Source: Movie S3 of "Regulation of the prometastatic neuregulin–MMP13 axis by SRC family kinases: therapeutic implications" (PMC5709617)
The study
The authors work with human breast cancer cell lines and ask whether dasatinib, a clinically approved tyrosine kinase inhibitor, alters signalling, matrix metalloproteinase 13 production and cell behaviour when the growth factor neuregulin (NRG) is or is not added.

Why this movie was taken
It is one of four conditions of a wound healing (migration) assay: with or without dasatinib, with or without NRG. A confluent MCF7 monolayer was scratched with a pipette tip to make a cell-free area. Here the cells were pretreated with dasatinib (3 h before the time of NRG addition in the stimulated conditions; general methods give 1 µM unless otherwise indicated) and received no NRG. Single panel of transmitted light on an inverted microscope, greyscale, no fluorescent marker; cell layers lie left and right of the vertical gap. The methods state one image every 2 h, for at most 48 h; the movie has 19 frames. No clock or scale bar is visible in the frames.

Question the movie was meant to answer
What do the cells at the wound edges, and the width of the gap, do over time with dasatinib and without NRG?

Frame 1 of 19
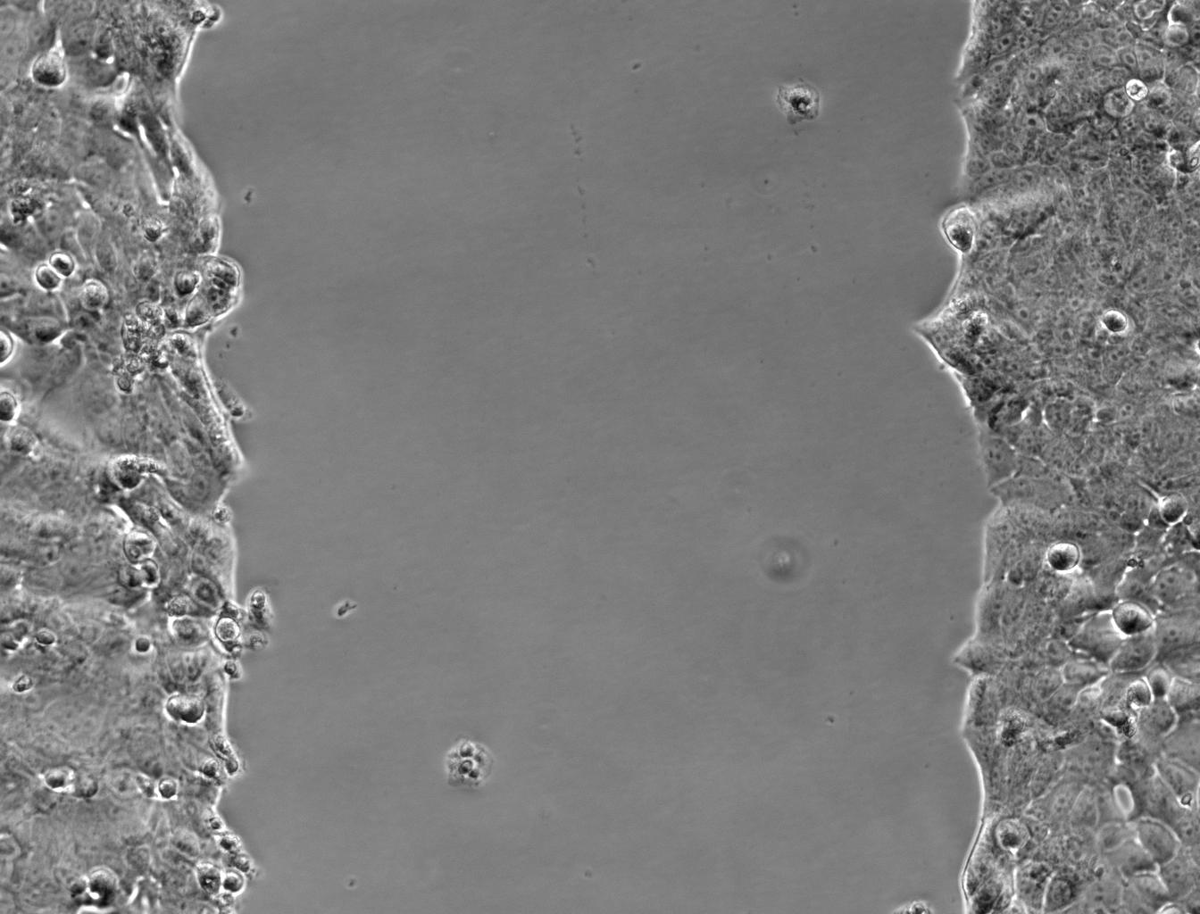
Two sheets of MCF7 cells, a breast cancer line that keeps its epithelial cell-cell adhesion, face each other across a strip that the pipette tip has cleared. In such sheets, losing neighbours on one side normally prompts edge cells to extend lamellipodia, build new adhesions and pull the followers along through cadherin junctions, so the gap closes by collective advance. Neuregulin can strengthen this by activating HER3 with its partner HER2. Dasatinib inhibits Src-family and Abl kinases, which help adhesions turn over and protrusions form. With the drug but no neuregulin, this condition tests how much the edges move without added growth factor while those kinases are inhibited.

For now the wound looks fresh. Both sheets are still packed up to their margins, and the edge is mostly a sharp, phase-bright line, suggesting thick or slightly retracted borders, with no broad, thin lamellipodia evident. The few pointed corners are probably where the scratch tore the sheet or where cells remain anchored, though early protrusion cannot be excluded from one frame. One margin is more ragged, with rounded cells and fragments that are probably scratch damage. A few isolated cells or clumps remain in the otherwise bare gap, too few to fill it.

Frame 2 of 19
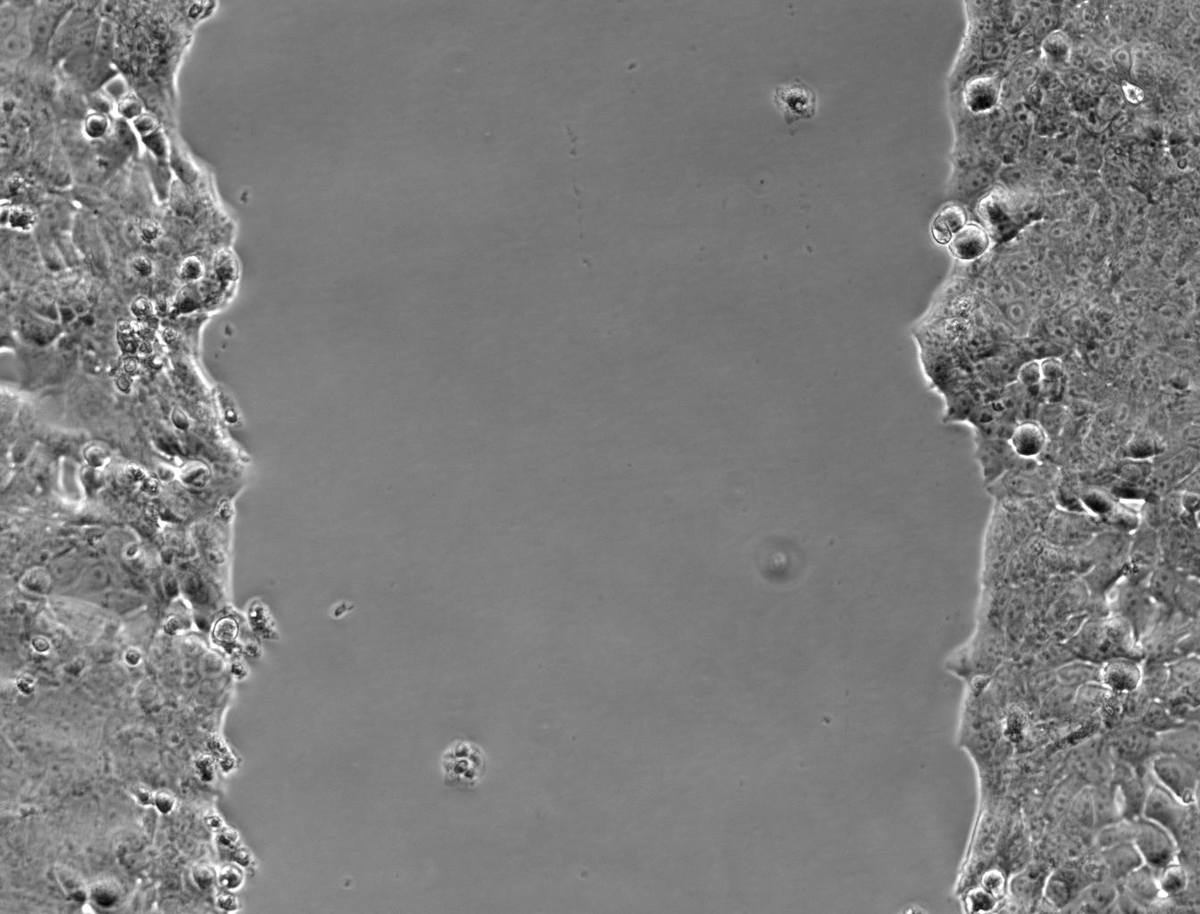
Both sheets rearrange internally over this interval, nominally 2 h, but barely advance, so the gap narrows by only about 1%. Most of the margin is still a sharp, phase-bright line without broad lamellipodia. The clearest change is local: the pointed corner on one sheet has become a blunter lobe as the border beside it fills out, while a rounded bulge on the opposite edge has flattened into a smoother contour. Edge cells can therefore still reshape and spread a little. Limited protrusion fits inhibited Src-family kinases slowing adhesion turnover. Missing neuregulin alone is a weaker explanation, because the matched drug-free, unstimulated wound narrowed by about 4% over its first interval, though a start-up lag in this field is still possible.

Cells also round up at new sites, and closely paired round cells appear at and behind the more intact margin. These are probably mitoses, which would mean that some cells still cycle under the drug, although detaching or dying cells cannot be excluded. The clumps in the gap neither spread nor migrate, so they contribute nothing to closure.

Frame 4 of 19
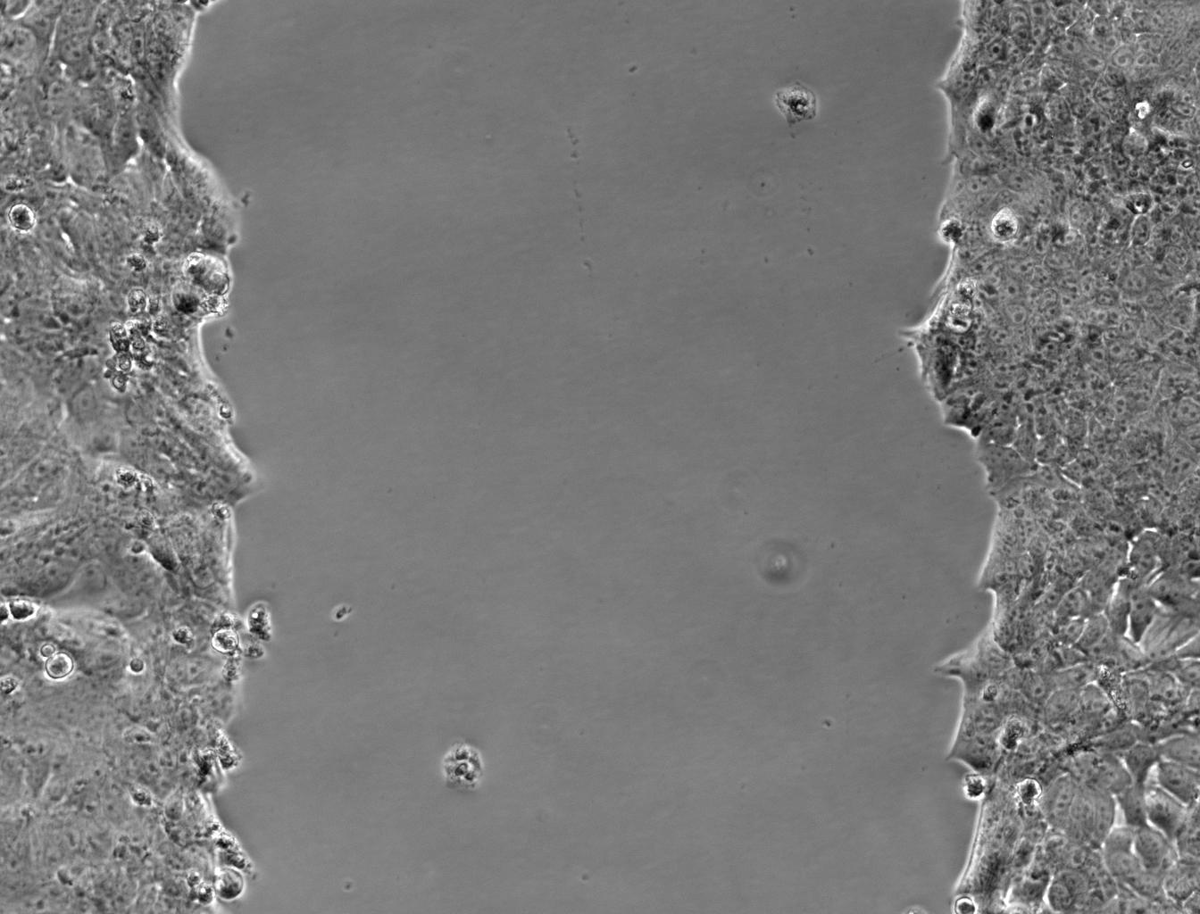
The margins now pull into points without the sheets advancing. The lobe that had blunted draws out again into a fine, spiky tip, so its earlier blunting was a passing fluctuation. Another corner on that margin lengthens and smaller points appear along it, while on the opposite edge cells behind one tip align obliquely toward it. Smooth, concave, phase-bright borders between points suggest that contractile tension, perhaps from actomyosin bundles, is held at a few adhesive anchors. Edge cells can therefore still protrude locally, but the protrusions do not broaden into lamellipodia that draw the sheet forward. Slow adhesion turnover under Src-family inhibition could explain this. Weak drive without neuregulin is not enough by itself: drug-free, unstimulated MCF7 sheets had narrowed their gap by about 10% at the same time, with thin lamellipodia ahead of the margin, against about 1% here.

Behind the edges, several open slits between cells close as the sheets flatten. Many earlier round cells are gone, including the pair behind the intact margin, leaving continuous epithelium. This favours completed division and respreading, although the marginal cluster may partly have detached.

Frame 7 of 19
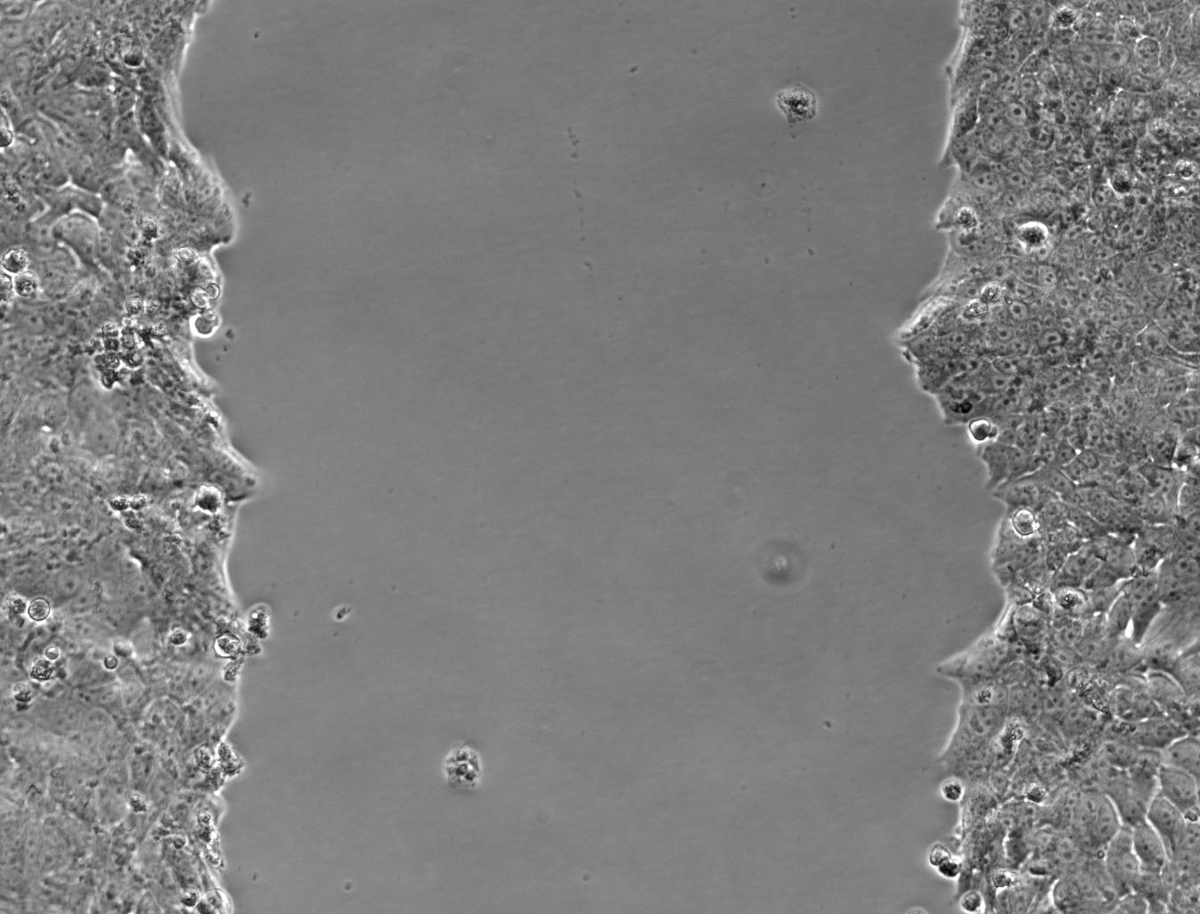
Twelve nominal hours after the first frame, the two sheets still hold position rather than migrate, so the gap stays close to its original width. The large lobe gains only slightly, mainly by filling out along its lower flank, while the border below it loses a small point and draws back into a concave arc. Local gains and losses thus nearly cancel. The sharpest tips on both edges keep their positions, which supports stable adhesive anchors resisting contractile borders. Slow adhesion turnover under dasatinib could explain this. Absent neuregulin is unlikely to be the whole reason, since the drug-free, unstimulated wound had lost about 18% of its width by the same time.

On the ragged margin, the swollen cluster breaks into smaller spheres, more like dying or shedding cells than division. Other cells newly round up in both sheets, but one behind the opposite edge has apparently stayed round for about 6 h, long for normal mitosis. My earlier lean toward division therefore cannot cover all round cells. Slits also widen in one sheet, so its closure of internal gaps was not uniform.

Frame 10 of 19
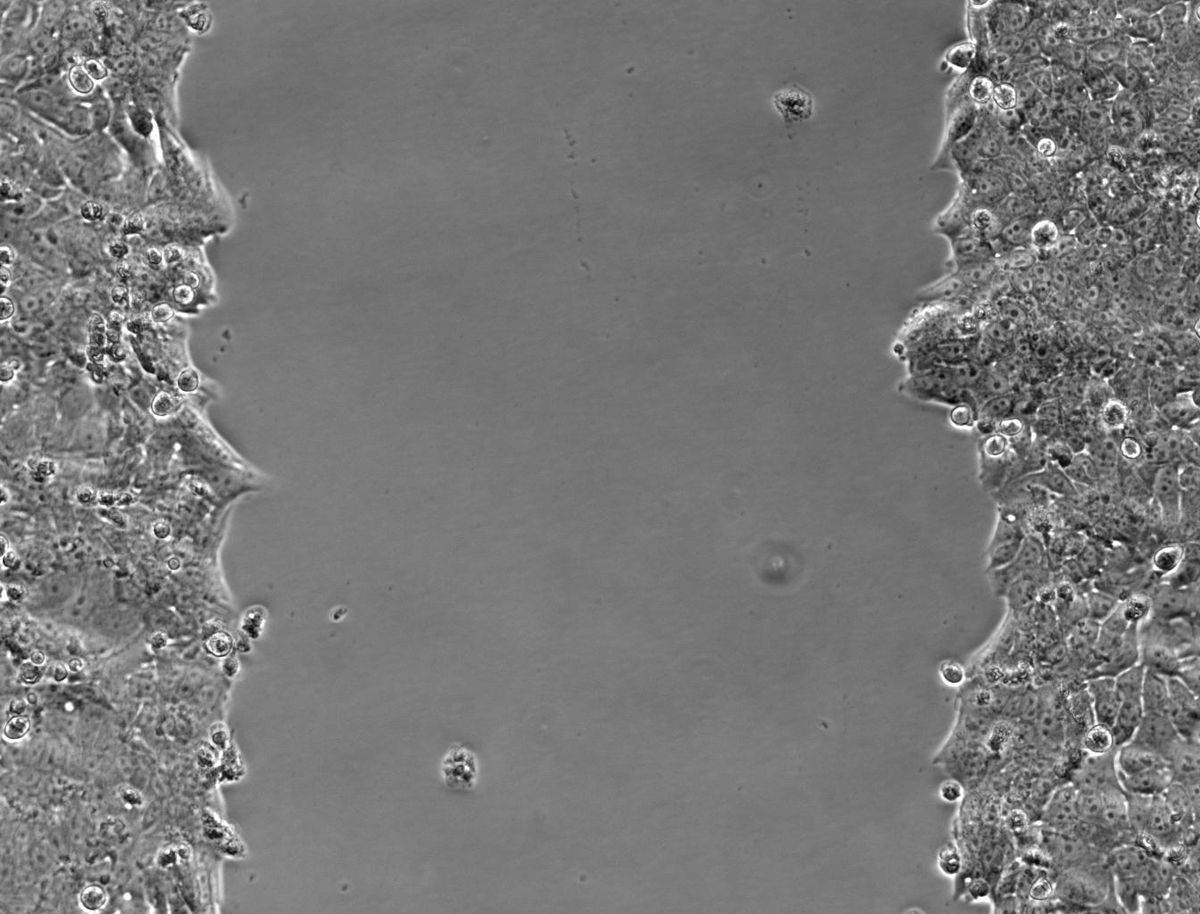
Eighteen nominal hours after the first frame, the gap is still about its original width, because the edge cells keep exchanging small gains for losses. On one margin, the sharp spike fails: its tip cell contracts into a compact body, then rounds up at the border, probably after losing adhesion by entering mitosis or dying. That corrects my view of the tips as uniformly stable anchors. The large lobe's lower flank fills out to a second point, while the main spike on the opposite edge persists between concave borders, consistent with contractile tension.

Round, refractile cells become more numerous in both sheets. In each, a single round cell is joined by a second within about 2 h, but both members of the pair are about as large as, or larger than, the original, where two daughters should each be smaller. A neighbour rounding up beside it is therefore at least as likely as division. Another cell has stayed round throughout this interval, more like arrest or death. Deeper in one sheet, wide slits narrow to thin seams as cells spread. Local spreading therefore remains possible, but is not converted into collective advance. Drug-free, unstimulated sheets kept closing over the same hours, so kinase inhibition is the likelier cause.

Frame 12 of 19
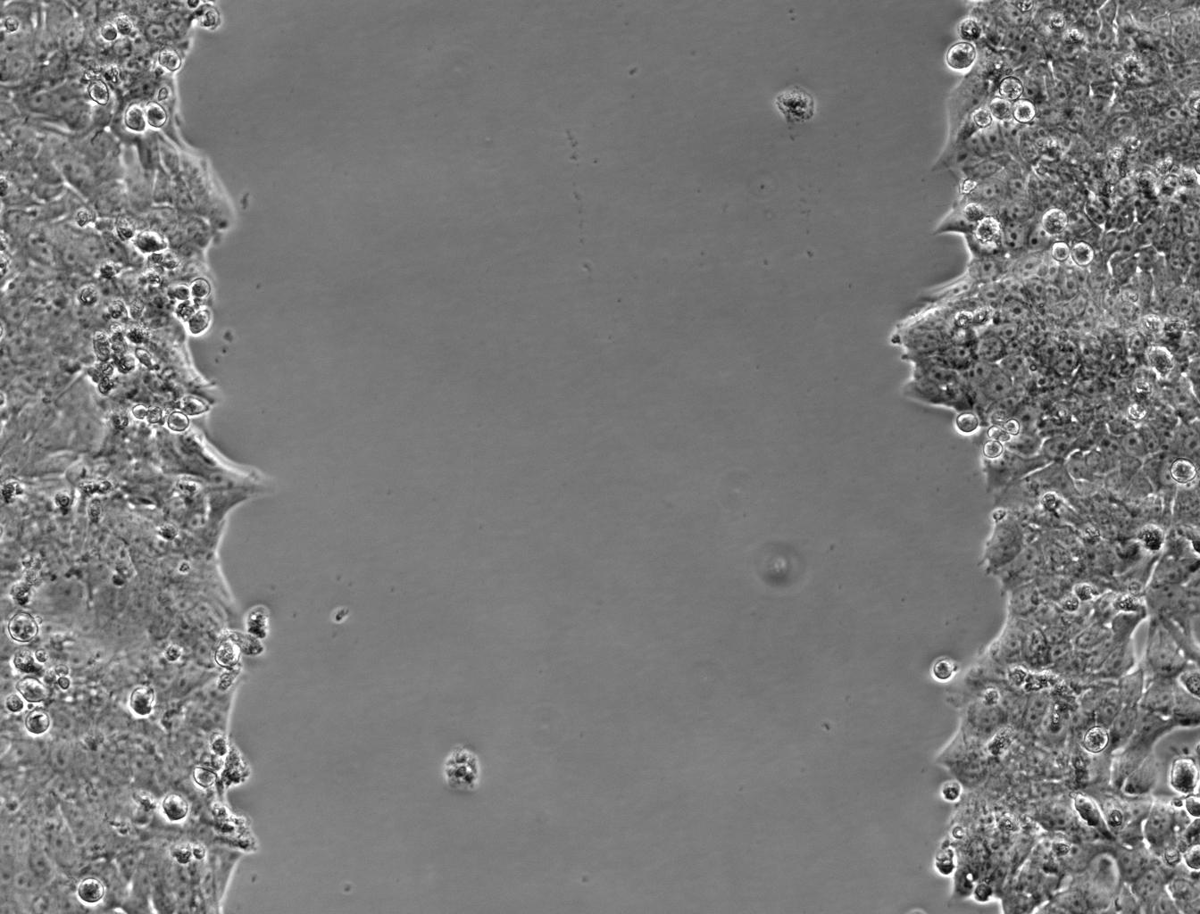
Some 22 nominal hours after the first frame, the sheets keep remodelling without migrating, so the gap has not measurably narrowed. Above the large lobe, a small border point sharpens into a hooked spike while the arc between them deepens, and the main spike on the opposite edge persists but narrows as its upper flank hollows. This fits contractile borders pulling against a few adhesions, with too little protrusion to fill the bays between them.

Behind the hooked spike, a cell lying flat in the sheet rounds up and about 2 h later two unequal round cells sit close together. This could be a division, but a second neighbour rounding up would look the same, because the two together are larger than the first. A larger neighbour stays round throughout, as does a cell hanging from the lobe's base. Beside that cell, a round pair gives way to a cluster of smaller spheres, more like fragmentation. Probable death or arrest is therefore better supported than division, and neither moves the edge.

Deep in the same sheet, seams that had narrowed elsewhere are now matched by slits opening into wide holes, probably through cell retraction or loss.

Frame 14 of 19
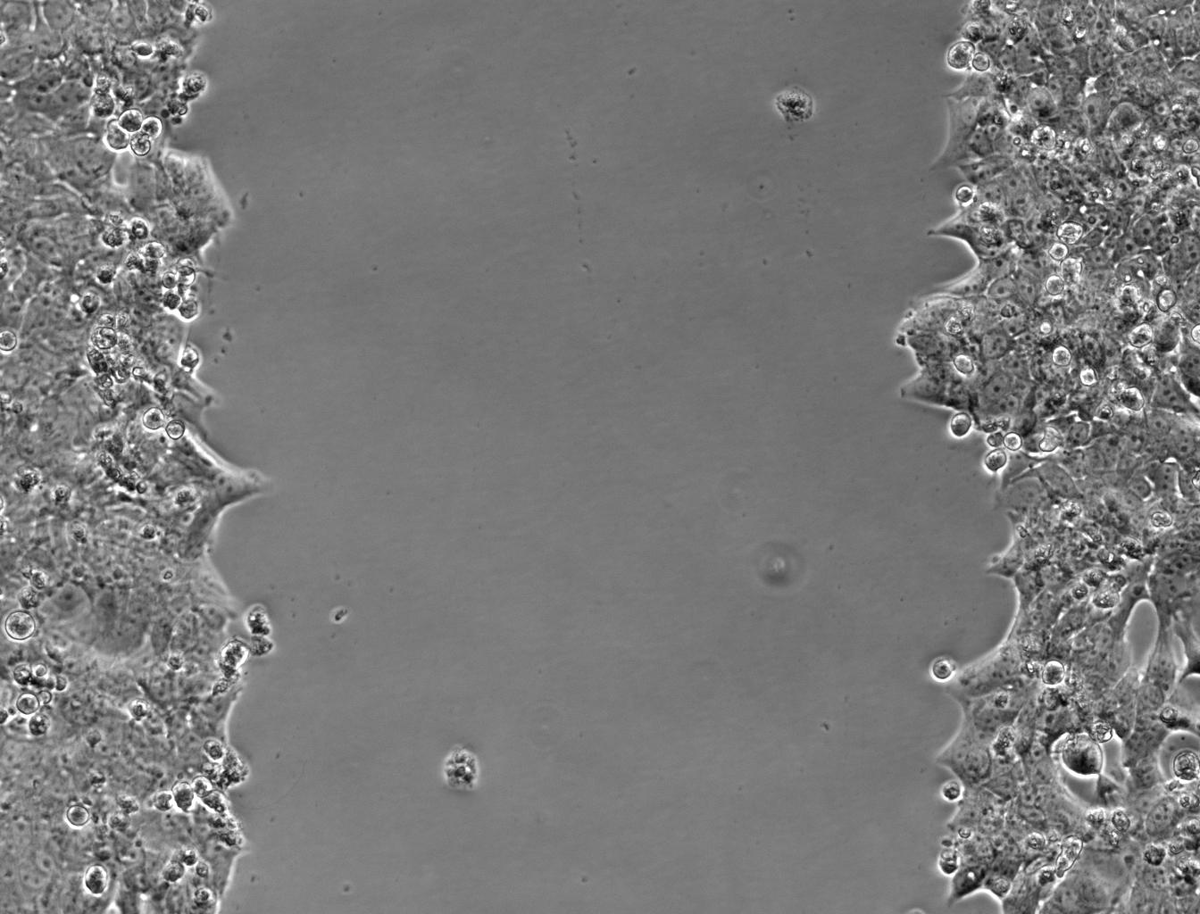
Some 26 nominal hours after the first frame, the sheets are still holding and even giving up ground locally, so the gap has not narrowed. The bay between the hooked spike and the large lobe deepens while both points stay put. Farther along that margin, an edge cell's border draws back, leaving a small point beside a deeper concave arc. This continued hollowing between fixed points again fits contraction against a few adhesions with little protrusion to refill the bays. Missing neuregulin alone does not account for it, because drug-free, unstimulated sheets were still gaining ground at this stage, their gap about 29% narrower than at the start.

More small, refractile round cells appear behind the lobe, and on the opposite sheet a round pair becomes a four-sphere cluster that has not spread. Without clear single-to-pair sequences, I cannot call these divisions; detachment or death is equally plausible. The round cell at the lobe's base also persists, further favouring arrest or death.

Deep behind that margin, neighbours partly cover one wide hole while a new opening forms around a rounded body, so loss and local spreading coexist.

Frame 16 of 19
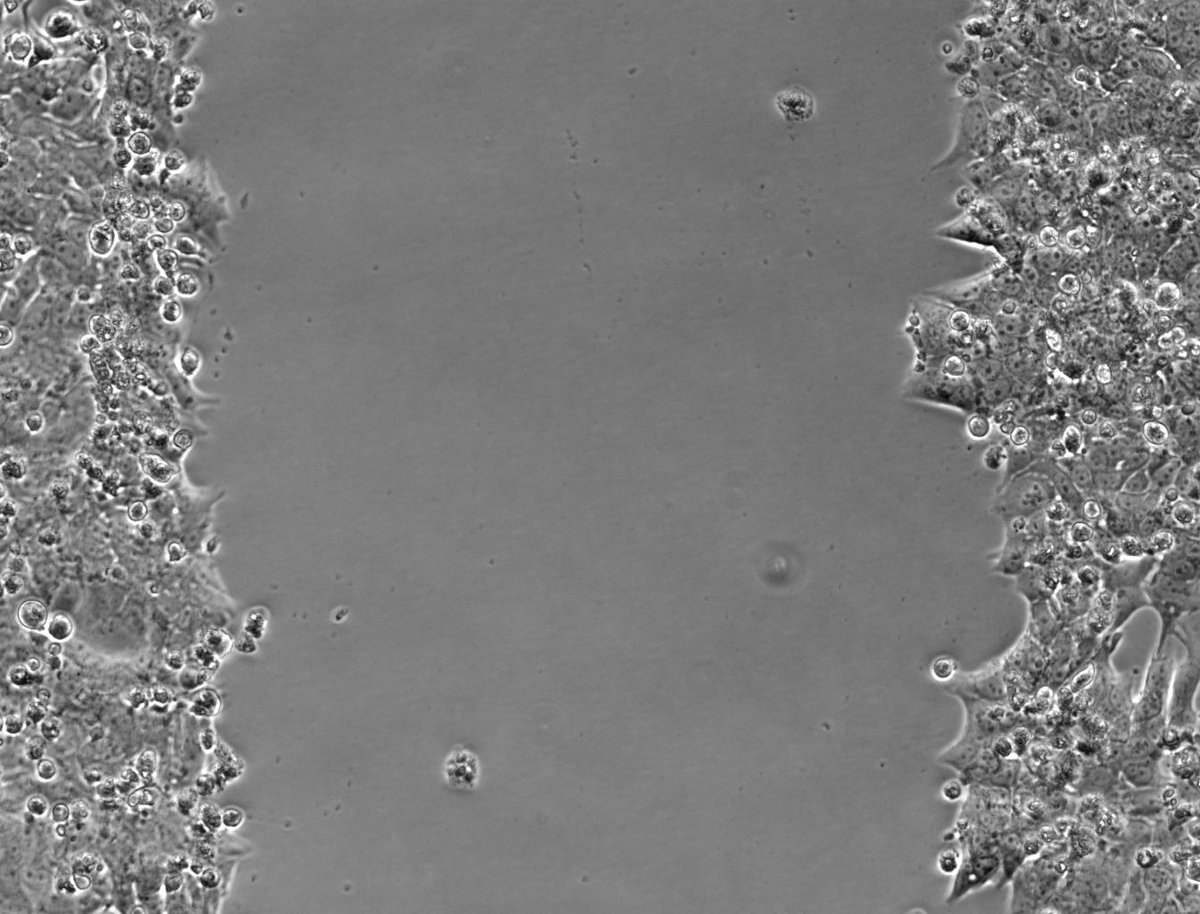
The main spike, one of the longest-lived points on either edge, has let go, so its sheet loses ground there and the gap widens locally. Most of the collapse takes under one nominal 2 h interval, leaving a small point below a new concave bay. This release fits loaded border tension exceeding a failing adhesion, so the anchor I treated as durable was not permanent. On the opposite edge, the hooked spike and lobe hold while the cleft between them cuts deeper, and a bay farther along also deepens slightly.

Round, refractile cells become more numerous in both sheets, suggesting increasing detachment or death. Deep behind the failed spike, a large cell that has been round for some 8 h keeps its full size as a second round cell of different texture appears beside it. That is a neighbour rounding up rather than a division, and so long a rounded state points to arrest, detachment or death. In the opposite sheet, the hole around the rounded body disappears beneath granular cells or debris while the elongated hole persists. Neither process advances the edges, about 30 nominal hours after the first frame.

